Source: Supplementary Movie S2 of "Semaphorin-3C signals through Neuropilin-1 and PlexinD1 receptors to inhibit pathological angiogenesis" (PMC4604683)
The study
The authors ask how the secreted guidance protein Semaphorin-3C (Sema3C) acts on endothelial cells, using cultured human umbilical vein endothelial cells (HUVECs) and mouse retinas. In culture, Sema3C is supplied as conditioned medium from pericytes made to express it; medium from GFP-expressing pericytes is the control.

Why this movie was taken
It is one of a pair (S1 and S2) comparing control and Sema3C medium, without added VEGF. By the order in the text this one should be the Sema3C-treated culture, but neither the caption nor the frames name the treatment. HUVECs were transduced with adenovirus carrying GFP-tagged VE-cadherin (green), an endothelial adherens junction protein, so green reports where that protein is. Single panel, wide-field time-lapse, 20x magnification. The printed clock runs from 0 to 59 min over 60 frames, about 1 min per frame. No scale bar is shown in the frames; the exact moment of medium addition is not stated.

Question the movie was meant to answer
Does the treatment change the distribution of VE-cadherin and the contacts between cells over about an hour, and if so where and when?

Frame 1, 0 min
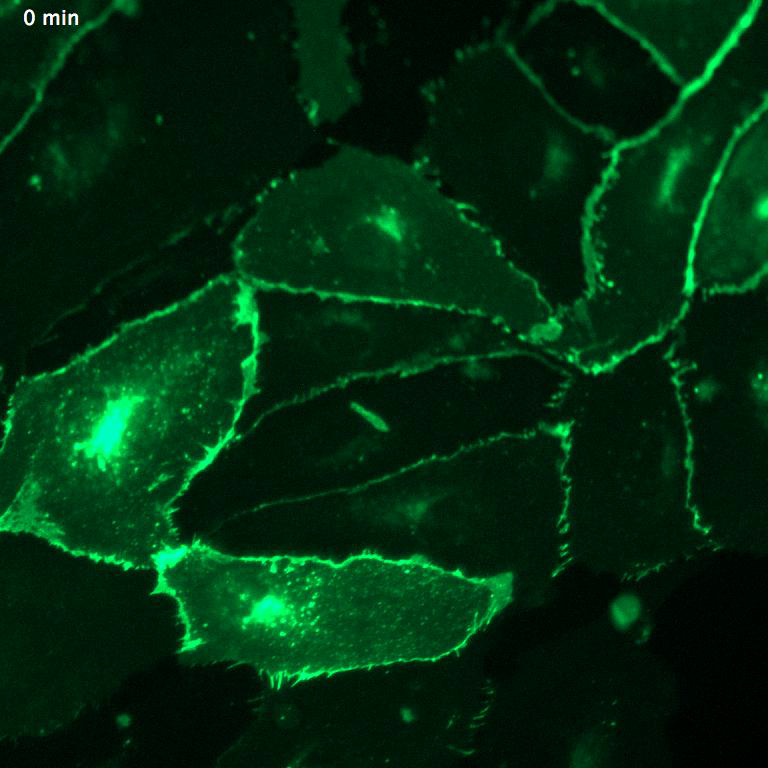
These endothelial cells hold their sheet together with VE-cadherin, which binds VE-cadherin on the neighbouring cell and connects through catenins to actin. From other work, cortical actin running parallel to the border supports smooth junctions, while actomyosin bundles pulling across it produce serrated ones; endocytosis and resupply keep the protein turning over. Class 3 semaphorins act through neuropilin and plexin receptors, which can weaken adhesion and collapse the cytoskeleton, so the experiment asks whether these contacts survive an hour of treatment, presumably with Sema3C.

At the first frame the cells are spread and largely joined, but their junctions are already mixed. VE-cadherin-GFP forms continuous lines along the long sides of the elongated central cells and thick bands between the upper-right cells, whereas other borders break into short comb-like spikes perpendicular to the edge, suggesting contacts under tension or being remodelled. Broader patches at some cell corners probably mark overlapping membranes. The two brightest cells also hold a compact pool beside the nucleus, probably Golgi, and scattered puncta that could be secretory or endocytic vesicles. Expression varies widely between cells, so dark areas may be cells with little reporter rather than gaps. One frame cannot show whether the serrated borders are opening or closing, or whether treatment has begun to act.

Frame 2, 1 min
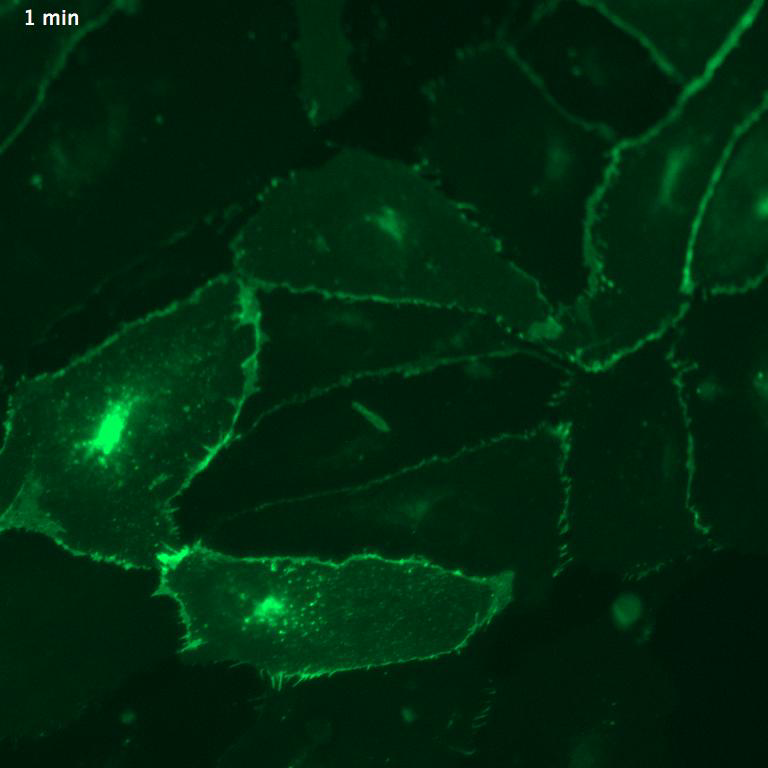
The endothelial cells keep their contacts essentially unchanged over this minute. VE-cadherin-GFP still runs in unbroken lines along the elongated central cells, the comb-like borders keep their spikes, and the overlap patches at cell corners hold their outlines, with no new gap opening between neighbours. The signal is weaker everywhere at once, in junctions, perinuclear pools and isolated bodies alike, while empty areas look slightly lighter; that points to a shift in exposure, focus or display rather than VE-cadherin loss, so brightness at 0 min is a poor baseline.

Endocytosis would be expected to thin junctions while adding internal puncta, and the puncta beside the nuclei of the two brightest cells do not clearly increase. Plexin signalling could already be under way unseen, since receptor activation can precede visible junction remodelling by minutes. The serrated borders neither close nor widen, so they are best treated as the starting state of this culture, not yet as a response.

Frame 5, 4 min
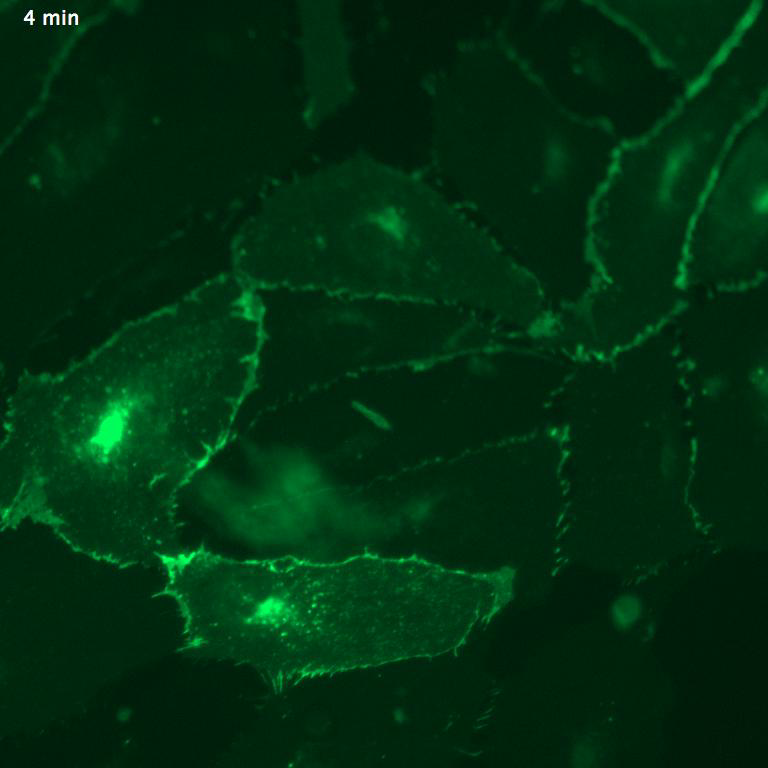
The endothelial sheet now begins to loosen at its borders, which pass from continuous adhesion toward separate attachment points. VE-cadherin along the elongated central cells thins and becomes beaded, and the upper part of the right-hand vertical junction splits into dots. Small dark notches appear between spikes around the upper central cell, and one thick upper-right band draws back from the corner where it met its neighbour. The change builds over 2 to 4 min while internal puncta stay sharp, so focus loss alone is unlikely.

The pattern fits actomyosin pulling on junctions, with membrane retracting between the surviving adhesions; the narrowing cell process at the top and longer spikes under the lower bright cell agree. Plexin signalling could drive this, but handling or medium change could too. Puncta do not clearly increase, so bulk VE-cadherin internalization is not evident. The brightest cells largely keep their borders. The hazy cloud appearing at 4 min is probably out-of-focus floating material, and it hides part of one junction.

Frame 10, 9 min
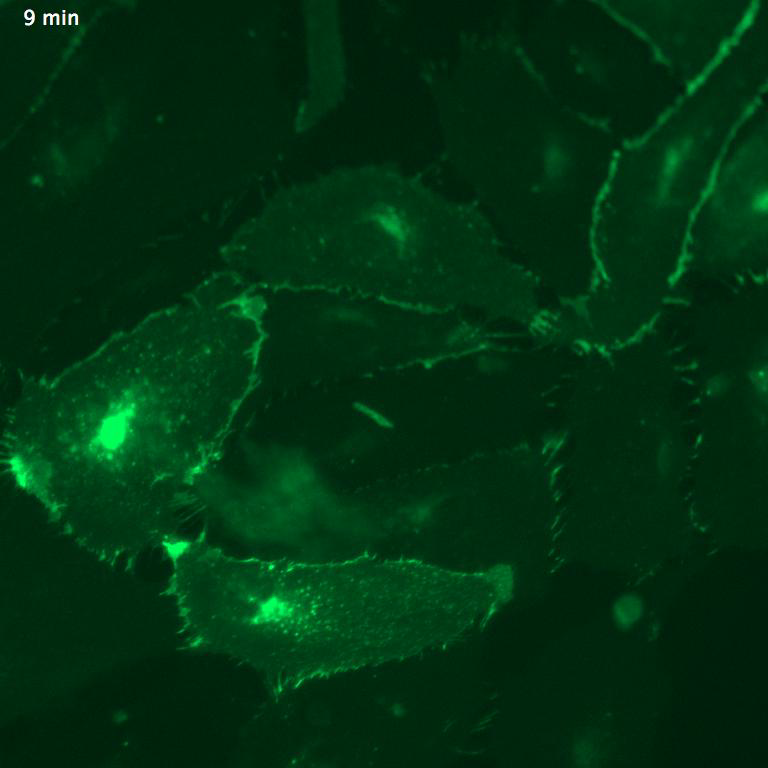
The endothelial cells are now contracting away from one another, and the loosening seen at 4 min becomes local separation, most clearly where several cells meet. Between the two brightest cells a notch opens at about 6 to 7 min and widens through 9 min, with fine VE-cadherin-bearing threads nearby, probably membrane tethers or retraction fibres left as the cell body pulls in. The upper central cell starts to part from its upper-right neighbour as well: dark spaces open beside its pointed end from about 7 min, and the compact VE-cadherin patch there shreds into parallel strands. The brightest cell's overlap patch on its far left condenses into a spiky, brighter edge.

Both right-hand vertical junctions become rows of slanted spikes, and the thick upper-right bands separate at their shared corner by 8 to 9 min while staying largely continuous along their length. Many straight borders thus outlast corners, where tension probably concentrates. VE-cadherin surviving in stretched spikes suggests pulling by actomyosin, perhaps downstream of plexin, more than wholesale removal. Puncta do not rise clearly, though faint central junctions fade, so some local loss or dispersal remains possible.

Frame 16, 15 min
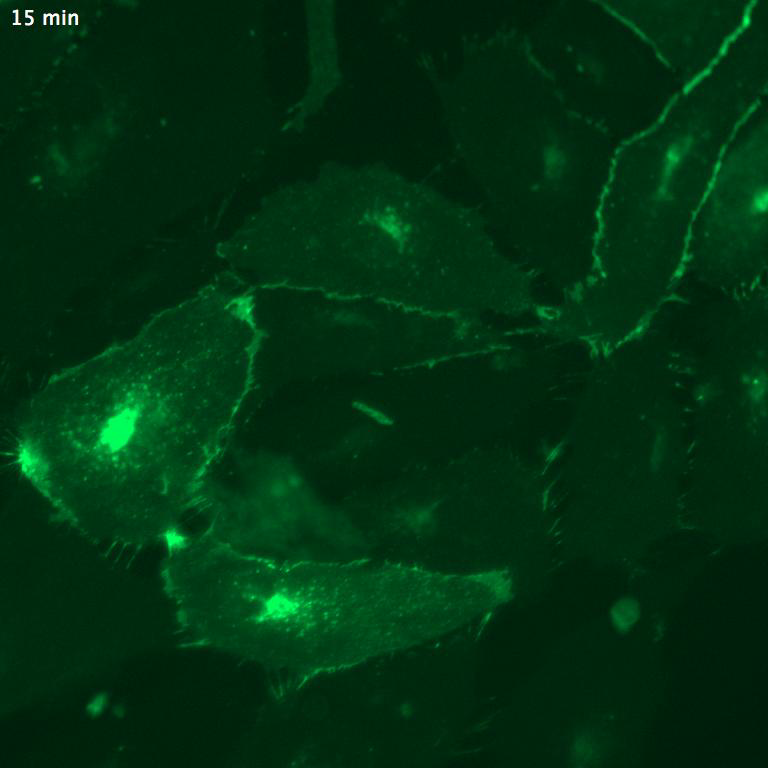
The endothelial cells are now remodelling in both directions, withdrawing at some borders while resealing others. The brightest cell pulls in its far-left margin, which tapers to a point trailing fine fibres, and thin spikes lengthen beneath it. The lower bright cell also leaves fibres as its underside draws in. Such VE-cadherin-bearing strands fit actomyosin retraction with adhesions still anchored.

Between these two cells the inner opening shrinks to a small rounded hole crossed by threads, while the outer notch stops growing at about 12 min but stays open. The separated upper-right corner rejoins into one continuous line. Local protrusion, perhaps Rac-driven, probably brings membranes back into contact there so VE-cadherin can re-engage, so some of the 9 min openings were reversible.

The gap beside the upper central cell's pointed end more than doubles, and the right-hand vertical junctions stretch into thinner, longer spikes. Beneath the right-hand cell the comb-like border lets go and a rounded bare space opens from about 12 min. The lowest faint central junction almost disappears, including where no haze covers it. Puncta around the brightest cell's perinuclear pool do not clearly increase.

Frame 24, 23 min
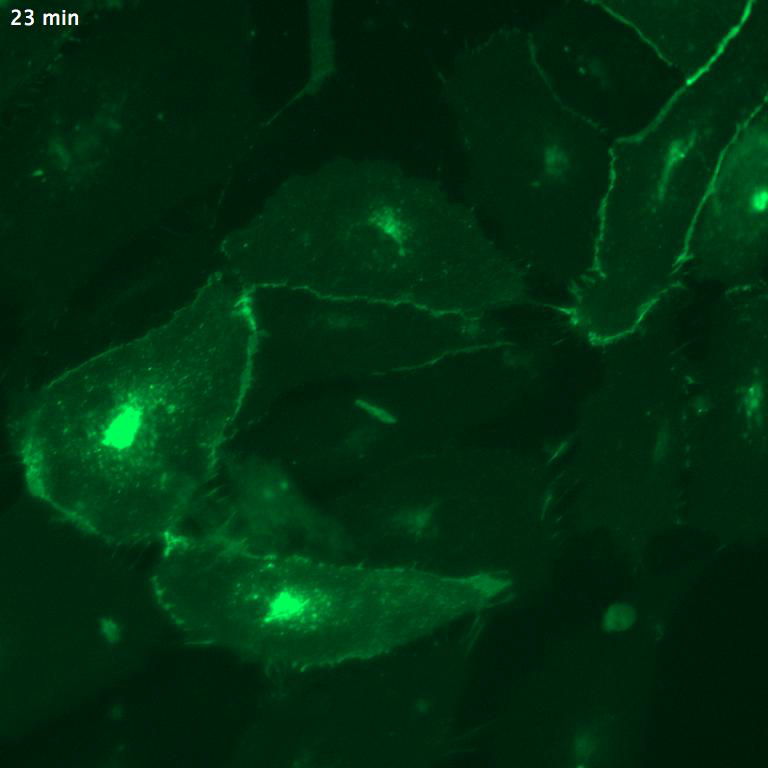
The endothelial cells now shift from withdrawal toward spreading and resealing where the two brightest cells meet, while the central gaps keep widening. The brightest cell's far-left margin, a point trailing fibres until about 20 min, rounds out into a smooth band by 23 min, and the spikes beneath it shorten or disappear. The outer notch between the two cells shrinks by about half, membrane fills most of the inner hole, and the compact VE-cadherin patch there opens into a branched contact. Relaxed contractility with renewed Rac-driven protrusion would explain this, though neither is measured.

In the upper right, the faint spiky junction above the corner becomes a fine line, and the upper-right cell's lower edge becomes a smooth arc, probably with cortical actin running alongside it.

Elsewhere withdrawal dominates. The gap at the upper central cell's right end grows more than twofold, leaving only strands across it, and rounded bare spaces enlarge beneath the right-hand cell. The right-hand vertical junctions stay fragmentary, and the process at the top draws out into a thread as it retracts. Puncta show no sustained rise, so there is no sign here of progressive internalization.

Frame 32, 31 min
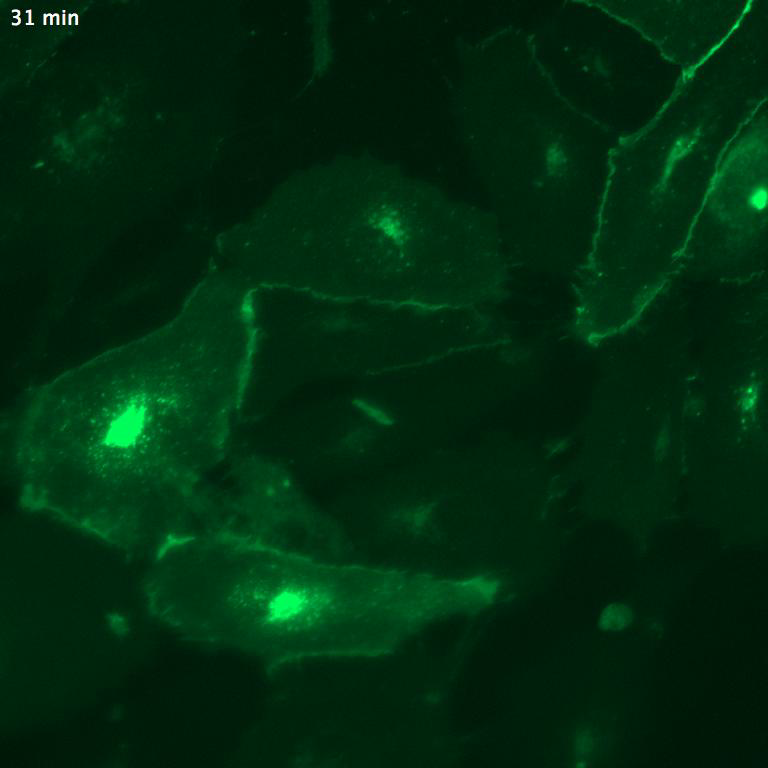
The endothelial cells now split into two behaviours: the two brightest close on each other while weakly attached ends let go. The notch outside their contact seals by about 31 min, and the VE-cadherin patch between them lengthens by about half over this interval, so membrane spreading is probably bringing fresh surface into contact. The brightest cell's far-left band spreads into a broad, faint sheet, and the lower bright cell's underside bows between anchor points. Their borders also look smoother, but the whole image is softening, so lost spikes here cannot be read securely as cortical actin replacing radial bundles.

At the upper right the corner lets go again at about 25 min and its ends draw together by 31 min, a second cycle of release and repair.

Elsewhere retraction continues. The upper central cell's right end withdraws steadily and its last VE-cadherin-bearing strand to the upper-right cell disappears by about 31 min, while the faint cell beneath it holds its end in place. The top process pulls in its thread, and the gaps beneath the right-hand cell enlarge. Peripheral puncta become fewer, which softening alone could produce.

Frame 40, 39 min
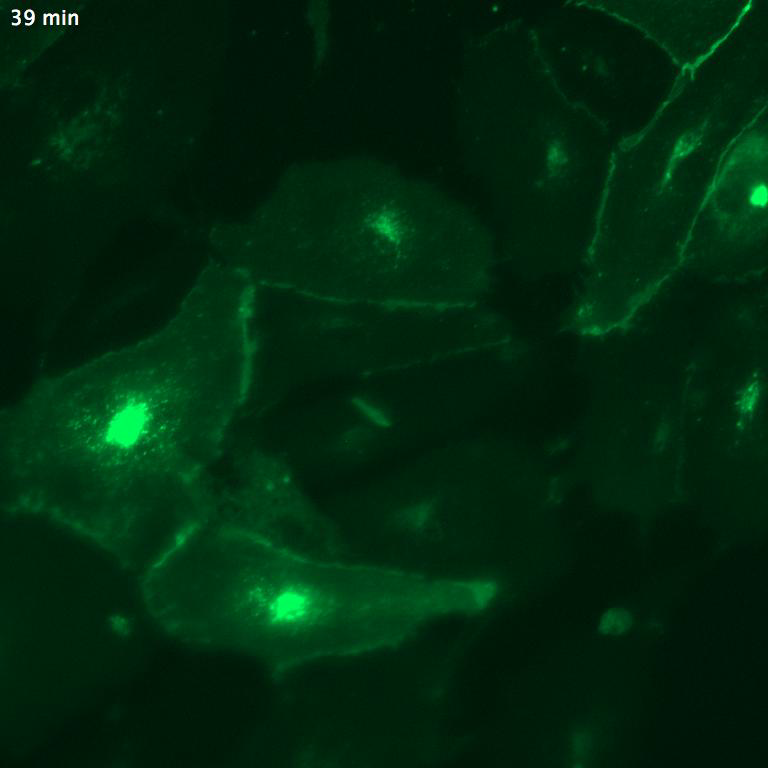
The two brightest endothelial cells now rebuild a junction between them. The short, branched VE-cadherin patch of 31 min loses its side branch and extends at both ends, becoming a nearly straight contact about half as long again by 36 min and about two-thirds longer by 39 min. New adhesion probably zippers outward from the surviving cluster as the brightest cell's membrane advances, with cortical actin steadying it. The same cell spreads its far-left sheet outward, so its protrusive phase continues. A small dark gap remains beside this contact.

The upper-right corner completes its repair at about 33 min, then slips apart again by 39 min, so adhesion there is labile rather than restored. The upper central cell's right end keeps withdrawing while its left end pushes out over the corner it shares with the brightest cell, which looks more like displacement than simple contraction. The faint cell beneath it still holds its right end in place. The upper-right cell's lower edge draws up slightly and loses some spikes.

Perinuclear puncta shift without clearly increasing, but advancing defocus hides small vesicles and smooths borders, so neither can be judged well.

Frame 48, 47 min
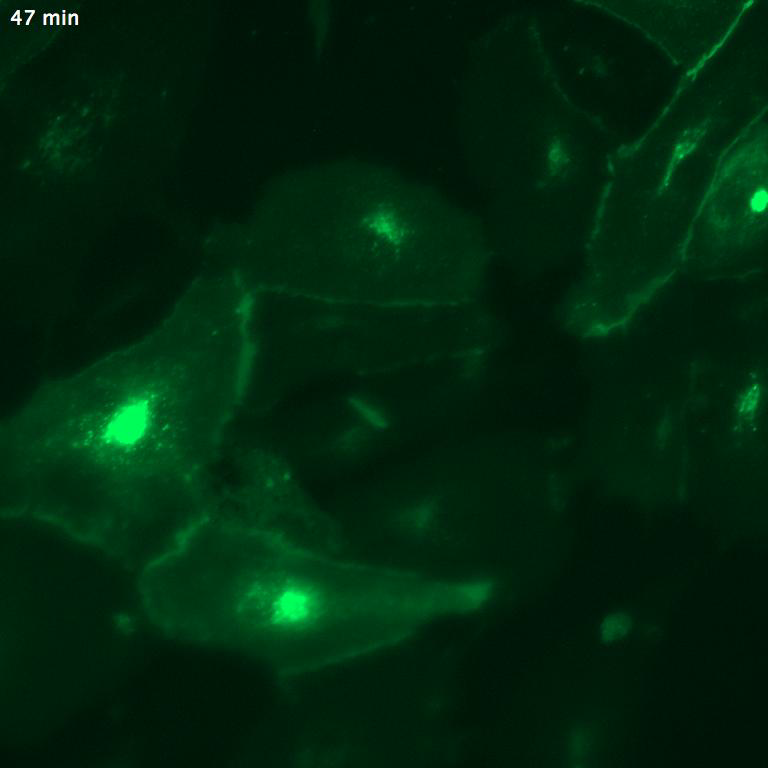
The endothelial cells continue to consolidate some contacts while others let go, so by 47 min the response remains local rather than a uniform collapse. The rebuilt junction between the two brightest cells lengthens by roughly a quarter, at both its outer and inner ends, and becomes gently kinked. VE-cadherin there is probably still clustering as the overlapping membranes adjust. The brightest cell's far-left sheet has spread out of view, so its protrusive phase persists.

The main new release is in the centre. The faint cell below the upper central cell, whose right end had stayed put since the early withdrawal, lets go at about 40 min and draws in steadily, and the cell beneath it retreats too, so the central gap widens again. Anchors that held for some 20 min can thus still fail, probably once tension outruns their adhesion.

The upper-right cell's left junction breaks into segments and its upper corner stays apart. Its lower tip, shrinking at 39 min, now spreads a diffuse fringe, suggesting renewed protrusion at a free edge.

Defocus is now too strong for small puncta to be counted, so junction thinning can be neither assigned to internalization nor separated from it.

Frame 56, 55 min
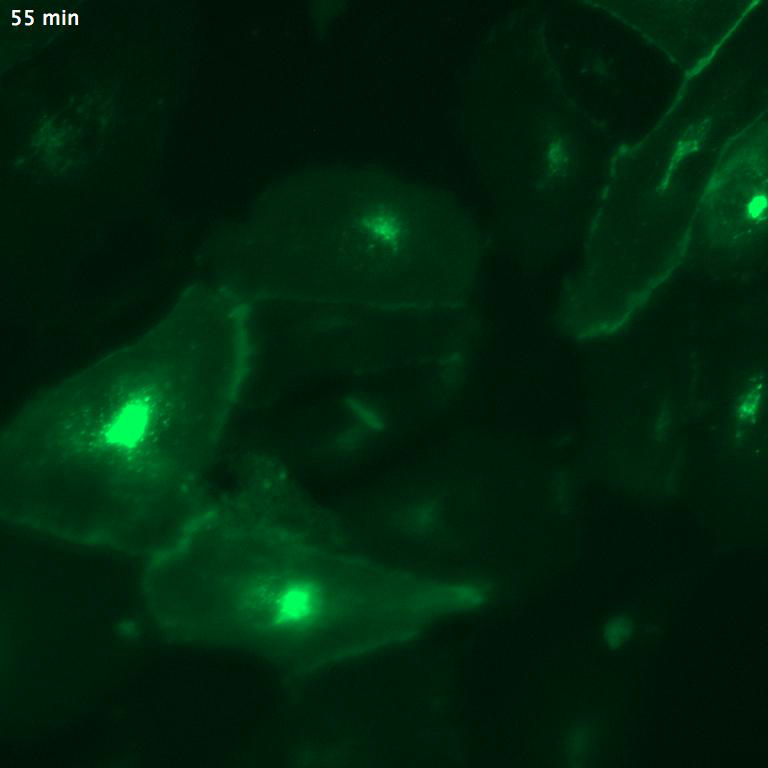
The endothelial cells remain divided between maintaining strong contacts and releasing weak ones, and another opening proves reversible. In the upper right, the corner still apart at 47 min rejoins by about 53 min, its third repair, and VE-cadherin there again runs as one nearly continuous line into the left junction, although its lower part stays segmented. The diffuse fringe at that cell's lower tip stays spread and edges slightly further into the gap, so the protruding membrane is holding its ground at a free margin.

The rebuilt junction between the two brightest cells persists, lengthens a little more and now meets the brightest cell's lower margin, consistent with a stabilizing contact.

Retraction continues elsewhere: the faint central cell's right end draws in almost as fast as over the previous eight minutes, the upper central cell's end follows more slowly, the lower bright cell's blunt tip narrows, and the brightest cell's upper corner loses its spike. Withdrawal is therefore still active rather than finished.

The upper central cell's lower junction and faint upper-right lines look thinner, but defocus and bleaching may contribute, and puncta can no longer be scored, so internalization remains open.

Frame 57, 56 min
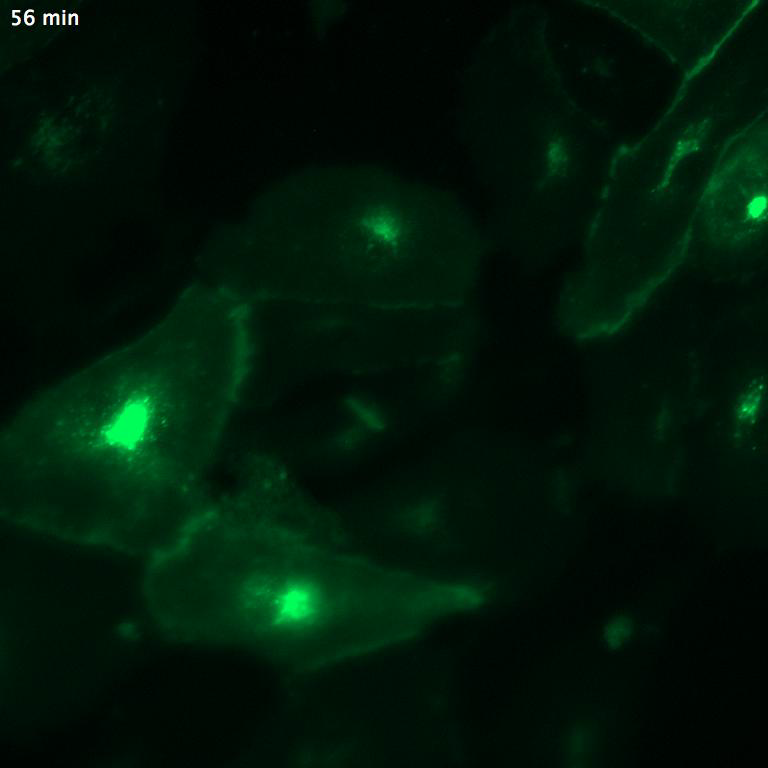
The endothelial cells hold their arrangement over this minute, with no contact visibly opening or sealing. The rebuilt junction between the two brightest cells keeps its kinked course and the small dark gap at its inner end. The upper-right corner stays joined above its still-segmented left junction, and the retracted ends of the central cells do not measurably move. Junctions, cytoplasm and cell-free areas all dim together, so this is an exposure or display shift rather than VE-cadherin loss.

One minute is too short to show that remodelling has stopped, and the faint central cell was still withdrawing over the preceding minutes. At the persisting contacts, VE-cadherin delivery and removal are probably near balance, with actomyosin tension not outpacing adhesion at that moment. Puncta around the brightest cell's perinuclear pool shift slightly, but small peripheral ones are blurred out, so a rise in internalized VE-cadherin could go unseen.

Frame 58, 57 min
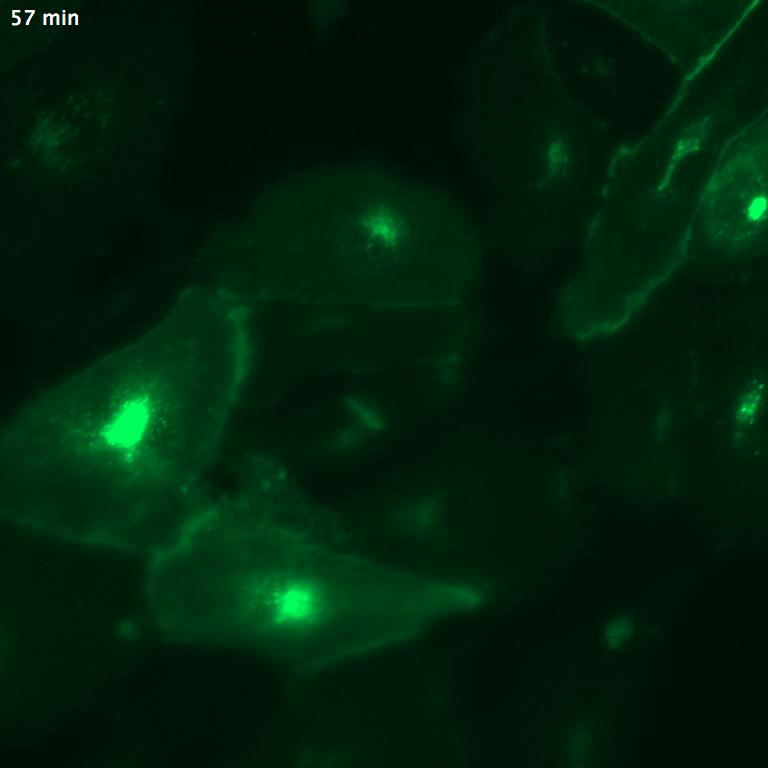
The endothelial cells again hold their contacts, with no border clearly opening or sealing in this minute. The rebuilt junction between the two brightest cells keeps its kinked course, and the small dark gap at its inner end persists, so adhesion is being maintained there without yet extending across the remaining space. The upper-right cell's left junction stays segmented, and the retracted ends of the central cells stay where they were. Cell bodies and empty areas lighten together, reversing the previous minute's dimming, so this is a display fluctuation rather than a change in VE-cadherin.

The visible activity is inside the cells: puncta around the brightest cell's perinuclear pool rearrange, with a small cluster more distinct just beneath it. That would fit vesicles shuttling near the Golgi, probably along microtubules, but their direction cannot be read from two frames. With the image this soft, the absence of a visible increase says little about VE-cadherin internalization.

